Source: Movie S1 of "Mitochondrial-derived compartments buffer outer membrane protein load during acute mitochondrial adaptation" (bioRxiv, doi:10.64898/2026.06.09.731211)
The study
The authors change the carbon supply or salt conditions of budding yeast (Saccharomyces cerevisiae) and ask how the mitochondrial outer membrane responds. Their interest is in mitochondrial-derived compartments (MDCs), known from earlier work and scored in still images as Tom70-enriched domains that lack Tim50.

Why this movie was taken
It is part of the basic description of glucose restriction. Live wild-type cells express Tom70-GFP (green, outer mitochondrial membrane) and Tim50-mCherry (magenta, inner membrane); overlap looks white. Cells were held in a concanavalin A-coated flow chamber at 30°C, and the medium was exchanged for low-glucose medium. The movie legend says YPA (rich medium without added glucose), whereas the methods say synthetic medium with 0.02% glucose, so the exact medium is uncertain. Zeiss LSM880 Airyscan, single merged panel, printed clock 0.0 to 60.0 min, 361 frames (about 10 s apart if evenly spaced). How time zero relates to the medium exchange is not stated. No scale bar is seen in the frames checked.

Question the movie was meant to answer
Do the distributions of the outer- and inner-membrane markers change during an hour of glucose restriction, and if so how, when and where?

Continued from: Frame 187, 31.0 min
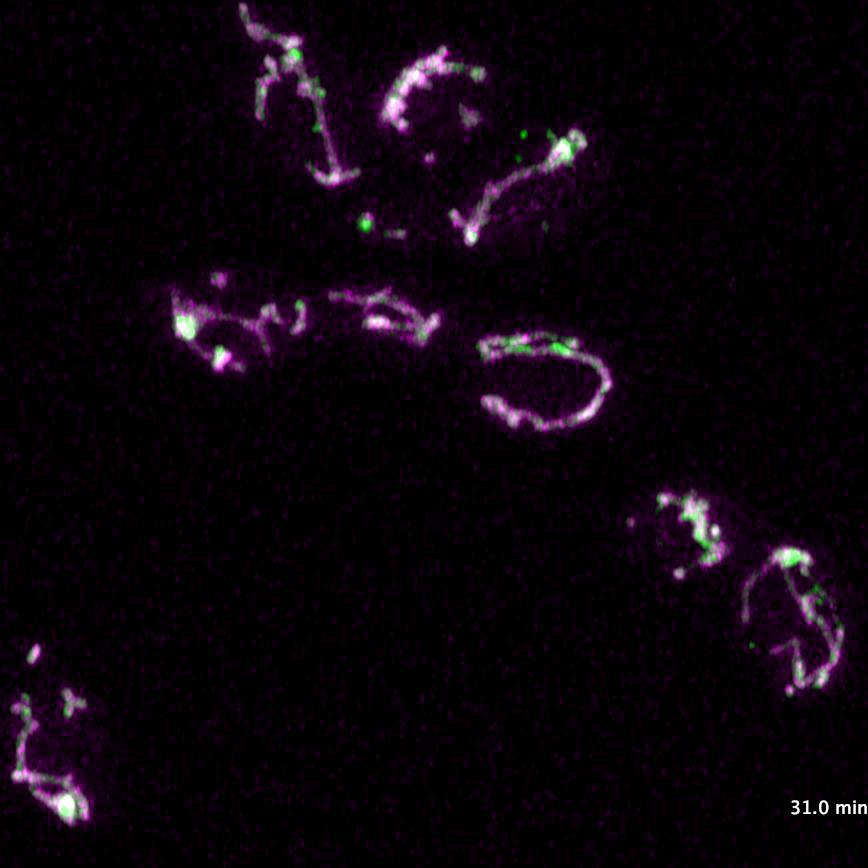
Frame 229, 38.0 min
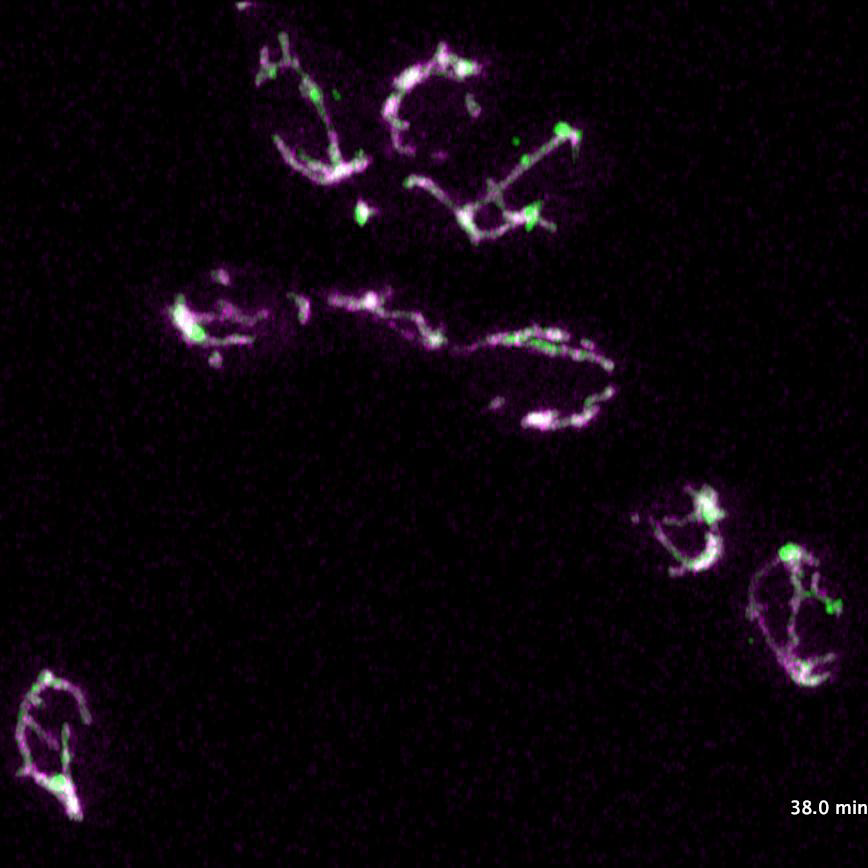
The outer membrane now holds Tom70 in compact domains in more cells while the networks reconnect. In the small cell's larger neighbour, the polar domain rounds up by about 34 min and a second Tom70-rich, Tim50-poor site becomes distinct on the flank, at a side-branch tip. The lower-left cell's pieces rejoin into a loop, and its polar domain moves to the nearby junction by about 34 min and stays there. The third cell's polar domain also sharpens, and the upper-central cell's far piece becomes modestly Tom70-rich from 36.7 min.

In the domain-rich cell, the missing tubule returns by 32.2 min and a domain reappears on it, favouring focus over loss. The domain spreads into lobes by 35.7 min, then compacts by 38.0. From about 37.0 min a tubule extends from this cell's pole into a small adjoining compartment, outlined by faint diffuse signal, and touches the fragment at its far end at 37.2–37.7 before drawing back by 37.8. The compartment is probably a bud or unseparated daughter, so this may be mitochondrial transport through the neck. The fragment again carries both markers, so its apparent separation was probably rotation.

The ringed cell keeps Tom70-rich segments along its arc; another occupies a crossing tubule at 34.5 min, and one sits at the near-pole tip from about 35 but fades by 38.0.

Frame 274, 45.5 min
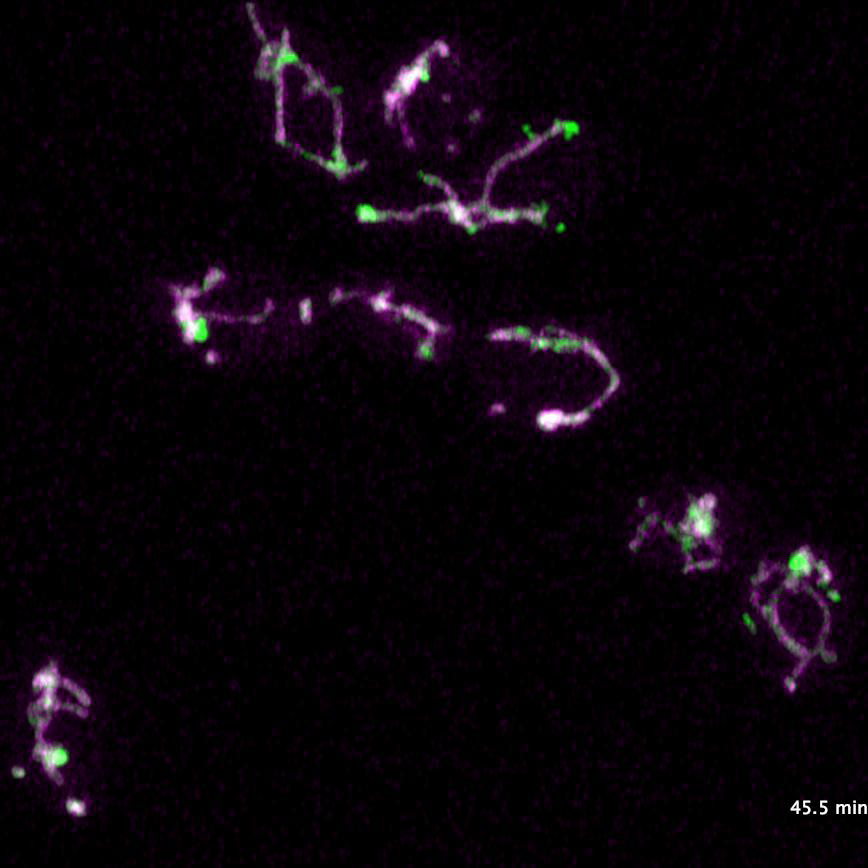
Mitochondria now join around established Tom70 domains without erasing them. By 41.3 min a tubule from the domain-rich cell again reaches the fragment in the small adjoining compartment, and this time the link persists to 45.5 as its path bends. Fusion would explain this, but a connecting tubule entering focus could too. Either way, continuity fits a bud or daughter still sharing cytoplasm with this cell. The fragment's Tom70-rich end becomes the tubule's tip and is prominent at 45.5 min; a shared membrane has not visibly dispersed the domain. The same cell's flank domain spreads into lobes by 39.3 min, gathers at 43.0 and fades again, with a punctum lying just beyond the tip by 45.5. This favours reshaping and focus changes over steady growth.

Compact domains also persist in the lower-left and third cells and at the pole of the small cell's larger neighbour, whose crossing tubule becomes part of an inner loop. The ringed cell reconnects at one pole by 39.3 min yet keeps its Tom70-rich segments. The joined pieces beside it have a modest Tom70-rich tip, clearest from 44.3. The upper-central cell shows only weak, changing Tom70-rich spots on its far piece and along its arc: the response is still uneven.

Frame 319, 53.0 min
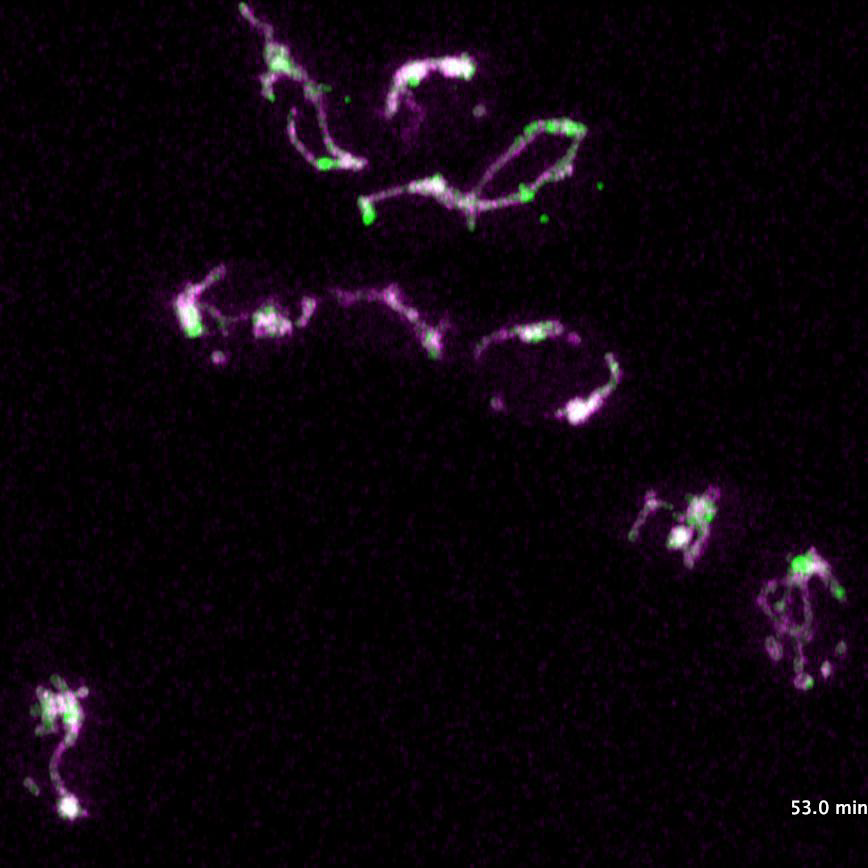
Mitochondria in the domain-rich cell close into a loop without dispersing their Tom70 domains. Its two tubules meet by 46.5 min, probably by fusion, although a closing segment entering focus could look similar. The tip cluster gives way to several Tom70-rich, Tim50-poor puncta spaced around the loop. The link to the fragment breaks intermittently from 47.3 min and is restored by 48.7, with the Tom70-rich end kept throughout, so the link is reversible, at least in this plane. Two Tom70 puncta stay off the network to 53.0 min, detached or tethered out of focus.

The upper-left network gathers a compact Tom70-rich domain at its lower junction, distinct from about 50.7 min. The ringed cell opens at its far end by 47.5 min; its arc segments merge into a patch that overlaps Tim50, while the other arm shows its own Tom70-rich site from 48.2. The third cell keeps its polar domain as both-marker mitochondria mass at the opposite end from about 47.8.

The lower-left cell's domain persists to about 52 min but is indistinct by 53.0 as tubules bunch at the far pole; overlap, movement or loss remain possible. The small cell's larger neighbour keeps its polar domain while its opposite end breaks into small both-marker pieces, perhaps through fission.

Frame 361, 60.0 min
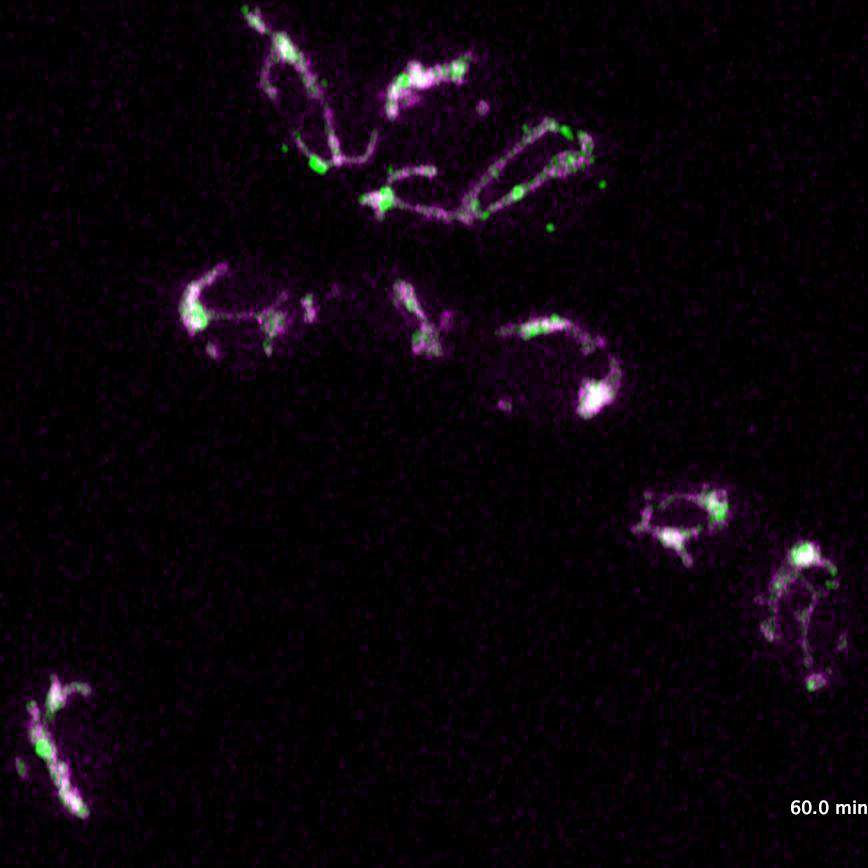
The outer membrane ends the hour with Tom70 still sorted into discrete domains that outlast repeated rebuilding of the tubules. The clearest is in the upper-left network: its compact, strongly Tim50-poor domain rides out to a branch tip by 53.7 min, swings with it and returns to the junction by about 57 min, remaining intact to 60.0.

In the domain-rich cell, the tip domain lies inward by 54.2 min, with a both-marker tubule extending beyond it, and remains there to 60.0 min. The loop opens and closes at the far pole between about 54.5 and 56.2, opens nearer the middle by 57.7 and is nearly continuous again at the end. Two off-network puncta barely move, one by less than about 3% of the cell's length, favouring detachment with anchoring, or tethering to unseen mitochondria, over free diffusion.

The lower-left cell's domain is distinct again from 54.2 min, so overlap or movement explains its absence better than loss. The ringed cell's patch again resolves from Tim50, and the upper-central cell's modest Tom70-rich spots become steadier.

Over the hour, Tom70 becomes selectively enriched in several cells without comparable Tim50 redistribution, mainly at poles, tips and junctions. The response is uneven, and without an unswitched control, glucose restriction remains only the probable cause.

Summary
Yeast mitochondria keep two membranes in close register, with Tom70 in the outer and Tim50 in the inner, while tubules divide, fuse and move. At 0.0 min most cells show both markers along cortical rings and arcs, but the domain-rich cell, an upper-left network and a small fragment already have Tom70-rich, Tim50-poor domains. New sites appear by about 4–10 min in the small cell, its larger neighbour and a third cell, and in the ringed cell at 16.7 min. At 21–28 min, two cells show thin, mobile Tom70-rich strands, which probably reflect flexible outer membrane. From 34 to 38 min compact domains are prominent, and after 50 min the upper-left network adds a large one; by 60.0 min most cells carry at least one. Domains cluster, spread and shift, and several remain through apparent breaks and joins in the tubules. The outer membrane thus seems to concentrate Tom70 locally, perhaps as MDCs, without a matching rearrangement of Tim50; what this does for the cell is not shown.

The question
Partly answered. Tom70 changes from mostly uniform to locally concentrated in most cells, whereas Tim50 stays on the tubules and forms no matching domains. The share of Tom70 signal in sites with over twice the frame's typical Tom70:Tim50 ratio rises from under 0.5% to several percent in the third cell (by 12–15 min), the ringed cell (by 21–36 min) and the larger neighbour (about 7% after 36 min). It stays near or below 1% in the joined pieces, and has no sustained rise in the domain-rich cell, which starts near 11%. Comparing 0.0 with 10.3 min shows the first new sites, 22.5 min a strand, 38.0 min compact domains and 60.0 min their wide spread. They lie mainly at poles, tips, junctions and along flanks. Timing differs between cells and some domains predate clock zero. What looks like one focal plane makes individual onsets uncertain. The overall Tom70:Tim50 ratio nearly doubles, mostly in the first half hour, as expected if Tim50-mCherry bleaches faster; this would not by itself create discrete Tom70 sites. Without an unswitched control, glucose restriction is only the probable cause.

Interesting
Domains keep their identity while connected to both-marker tubules, as in the domain-rich cell and the adjoining small compartment, probably its bud or daughter, from 41.3 to 60.0 min. A diffusion barrier or cargo self-association could retain Tom70. Persistence is fairly certain, the mechanism unknown. Photobleaching or photoactivating Tom70 inside and outside domains would test exchange; a bud-neck marker would show whether a domain is inherited.

Tom70-rich strands at 21.7–28.2 min could be outer-membrane extensions that later round up or separate; two nearly immobile puncta off the network at 60.0 min might be products. In concanamycin-treated yeast, MDCs exclude Tim50 and need the fission machinery for release (PMC4889329). Earlier puncta here left and rejoined the ring within a minute, so tethering remains possible. Confidence is moderate for the strands and low for that link. Fast volumetric imaging of wild-type and dnm1Δ cells with correlative electron tomography would show membrane continuity and any hidden mitochondria.

Cortical rings at 0.0 min give way to shorter, clumped or sparse networks in several cells by 60.0 min. Reduced actin-based or cortical support is possible, but total in-view Tom70 signal also falls by about 40%, so bleaching or cell or focus drift could contribute. Confidence is low to moderate. Whole-cell stacks with a matrix marker, actin and cortical-anchor reporters, and a constant-glucose control would distinguish these.

